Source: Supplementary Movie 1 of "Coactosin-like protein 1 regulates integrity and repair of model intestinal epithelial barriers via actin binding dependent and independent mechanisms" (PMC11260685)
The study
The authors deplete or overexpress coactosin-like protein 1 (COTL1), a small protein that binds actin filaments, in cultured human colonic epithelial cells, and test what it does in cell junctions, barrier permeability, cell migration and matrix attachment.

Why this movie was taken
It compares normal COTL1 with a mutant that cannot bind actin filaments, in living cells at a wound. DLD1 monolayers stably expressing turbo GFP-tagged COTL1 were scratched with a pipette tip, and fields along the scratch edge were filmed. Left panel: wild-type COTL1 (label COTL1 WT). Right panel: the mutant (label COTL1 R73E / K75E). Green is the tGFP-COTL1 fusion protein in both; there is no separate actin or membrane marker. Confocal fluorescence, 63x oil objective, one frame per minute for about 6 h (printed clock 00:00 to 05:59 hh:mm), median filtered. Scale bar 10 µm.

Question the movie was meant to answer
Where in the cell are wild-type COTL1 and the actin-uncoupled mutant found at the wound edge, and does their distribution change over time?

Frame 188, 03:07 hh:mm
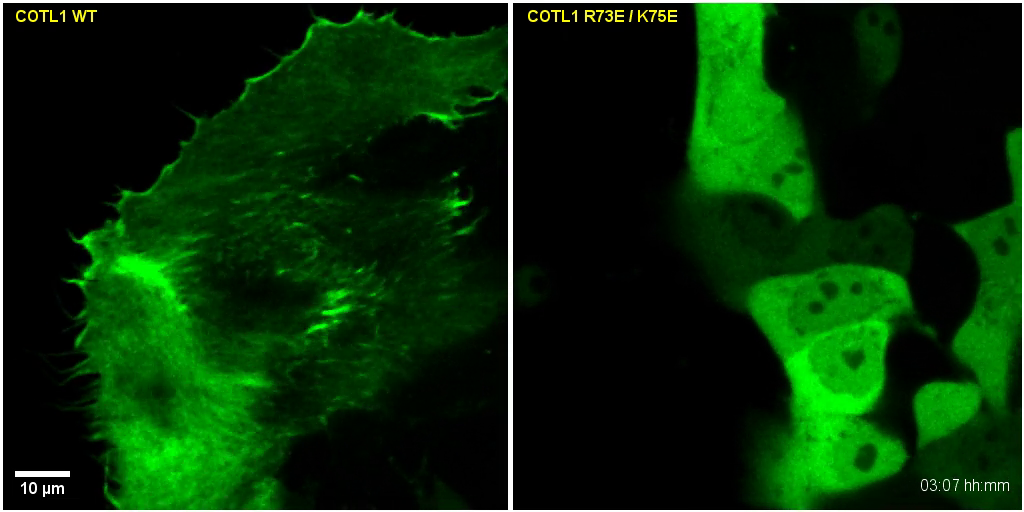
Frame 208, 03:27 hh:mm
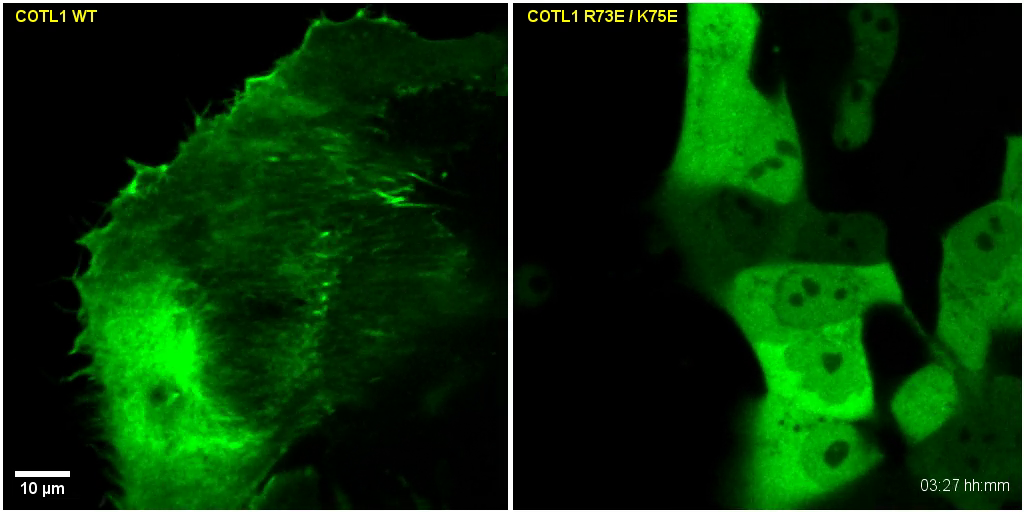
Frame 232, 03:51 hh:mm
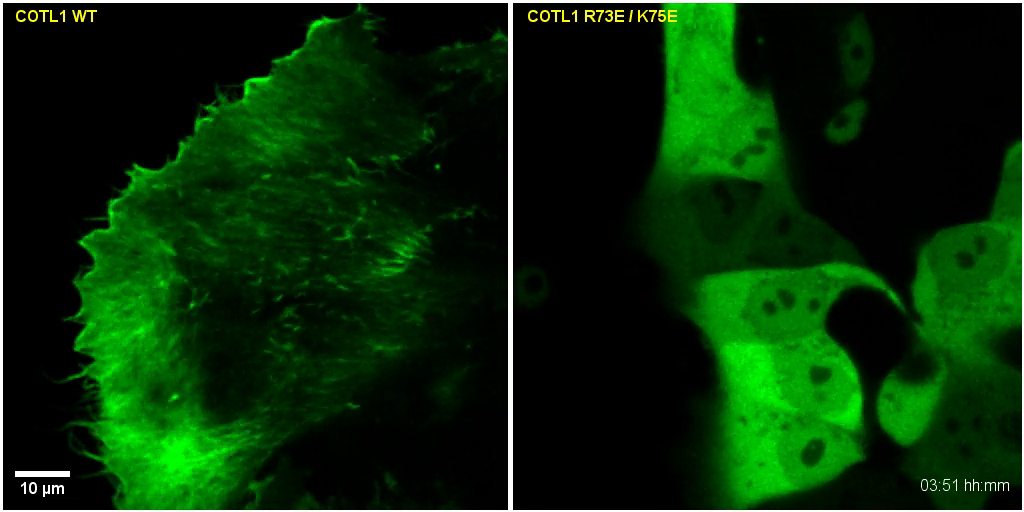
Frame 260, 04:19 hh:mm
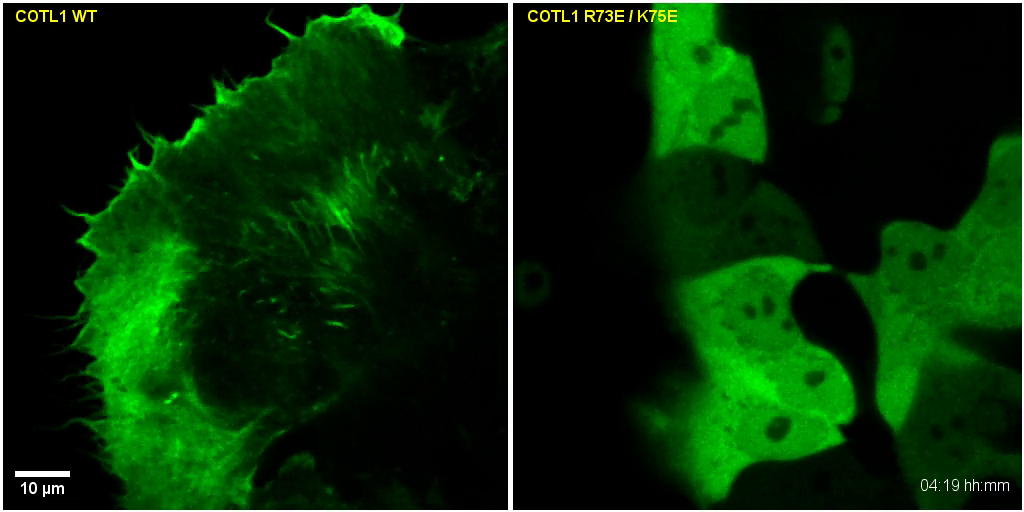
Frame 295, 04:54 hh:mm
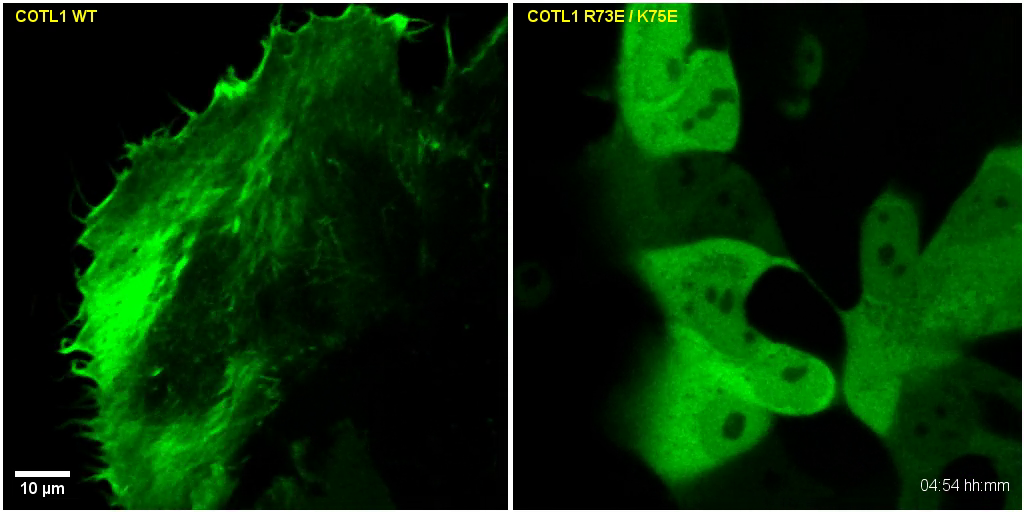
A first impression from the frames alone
A notch with a dense COTL1 focus recurs at nearly the same margin site two hours apart. A COTL1-rich bar runs inward from a marginal notch at 03:04-03:14 and disperses. A similar notch and oblique bar appear at about 05:17 at almost the same place on the margin, after the front has been remodelled in between. The notes report both but do not link them. Recurrence suggests a spatially fixed weak point: a strong adhesion or matrix defect that focuses contraction, or the seam between two overlapping wild-type cells, which the sharp bright/dim lamella border also allows.

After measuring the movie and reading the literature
A wound-edge dent stays put, rather than recurring
In one wound-edge cell, a small dent in the margin did not come back after two hours but stayed at the same place throughout, while short-lived dense patches of the actin-binding protein COTL1 appeared beside it twice.

What holds the notch, and whether it acts on COTL1, cannot be tested in this movie: it has one wild-type cell and no adhesion, actin or membrane marker. What can be tested is where the notch is and when dense COTL1 appears.

A migrating margin alternates spikes with inward bays. The first reader saw a notch with a dense COTL1 bar at 03:04-03:14, another at nearly the same place at 05:17, and proposed a weak point or a seam that comes back.

Both sightings are real, and the positions match to about 0.4 µm in a field without meaningful drift. But the notch did not return; it never left. It was found within 1.4 µm of one point in 119 of 128 frames between the events and in 92-130 of 138 frames with other segmentation settings. It moved out about 2.5 µm when the edge advanced at frames 183-187, then stayed. Two spikes beside it also stayed, in 129 and 135 of 138 frames. Of nine notches at frame 190 it was the most stable: 111 of 128 frames, others 5-71. So 'recurs' is wrong and 'spatially fixed' is right, for this one notch. Notches as a group are refound after 127 min no more often than random points.

The bars are separate, short events, different in angle and about 7 µm apart. Foci appear in only 2 of the 108 frames 192-299 while the notch persists; COTL1 is not enriched at notches; and the apex hardly moves as the second bar forms. Focusing of contraction is therefore poorly supported, though contraction was not measured.

A larger pattern is seen: a COTL1-dense lamella region whose border swept about 60 µm along the margin at 1.04 µm/min. Its mobility and the lack of any lasting line argue against a stationary seam; a sliding overlap remains possible. In 2 of 2 named bars that border stood just above the notch. Yet of seven border visits to this site only two gave a lasting focus, and the overlap is not beyond chance (23 of 60 near frames against 6 of 78 far; circular-shift p = 0.11). I do not claim that the notch, or the border's arrival, makes the bars.

The paper reports dynamic COTL1 at protrusions and stress fibres and shows scalloped fixed edges, but no tracking. The nearest opened paper describes festooned boundaries pinned at likely adhesions (PMC2535565). What remains new is one long-lived notch in one COTL1-labelled cell: a modest example of a known kind. Paxillin and membrane markers in repeat movies would decide the cause.

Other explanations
1. Weak point that focuses contraction. For: fixed position to 0.4 µm; this notch is the most stable of nine; both bars are next to it. Against: foci in only 2 of the 108 frames 192-299 while it persists; apex moves only -0.35 to -0.53 µm at 312-316 and then outward; COTL1 contrast at notches is slightly below shifted margin positions in all three periods (1.31/1.34, 1.43/1.46, 1.66/1.72). Contraction itself was not measured (no myosin, no force). About 0.15.
2. Seam of overlapping cells. For: sharp bright/dim border. Against: no lasting line in six temporal medians; border mobile. Needs a membrane marker; a sliding overlap is not excluded. About 0.1.
3. Matrix defect or debris. For: a substrate-fixed COTL1-poor hole lies about 25 µm away. Against: nothing visible at the notch. About 0.15, compatible with the best explanation.
4. Drift, splice or segmentation artefact. Against: checks. Under 0.05.
5. Chance. Notches in general are refound after 127 min at 12%, against 11% for random margin points, so two isolated sightings alone would prove little. The continuous track excludes this for the notch; it is not excluded for the two bars (p = 0.11).

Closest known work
Nearest opened: PMC2535565 (passages): in spreading cells the lamellipodium/lamellum boundary is festooned, with apexes at stress-fibre ends that likely are adhesions. Same: scallops tied to fixed points. Differs: an internal boundary; no COTL1. What is left as new: one outer-margin notch followed for over two hours in a COTL1-labelled wound-edge cell.
PMC11260685 (source, passages): COTL1 dynamic at the edge; no notch tracking.
PMC10482382 (opened, passages): MDCK colonies have actin cables at concave and focal adhesions at convex edges. Differs: colony scale; here COTL1 is not enriched at notches.
PMC3206032 (opened, passages): ventral F-actin waves, 1.61 +/- 1.06 µm/min in U2OS. Similar speed to the moving border; differs in probe, TIRF, size and lifetime.
PMC3890291 (opened, passages): COTL1, not R73E/K75E, supports T-cell lamellipodia; no site fidelity.
PMC4167701, PMC10918254, PMC12527913: search abstracts only, not opened.

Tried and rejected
Recurrence after 127 min for all notches: 12% against 11% random. COTL1 enrichment at notches: none, slightly lower than shifted positions; the map does detect both named bars. Seam in temporal medians: none, though the same images show the fixed hole. Bar formation tied to border arrival: 2 of 7 visits, p = 0.11, so my earlier wording was narrowed. Spearman test: not trusted. Border track after frame 210: jumps, and a fit over 210-296 is meaningless. Two segmentation settings that returned 0 of 138 were traced to the panel divider. Inward patch movement after frame 318 may be separate patches, so no speed is claimed.

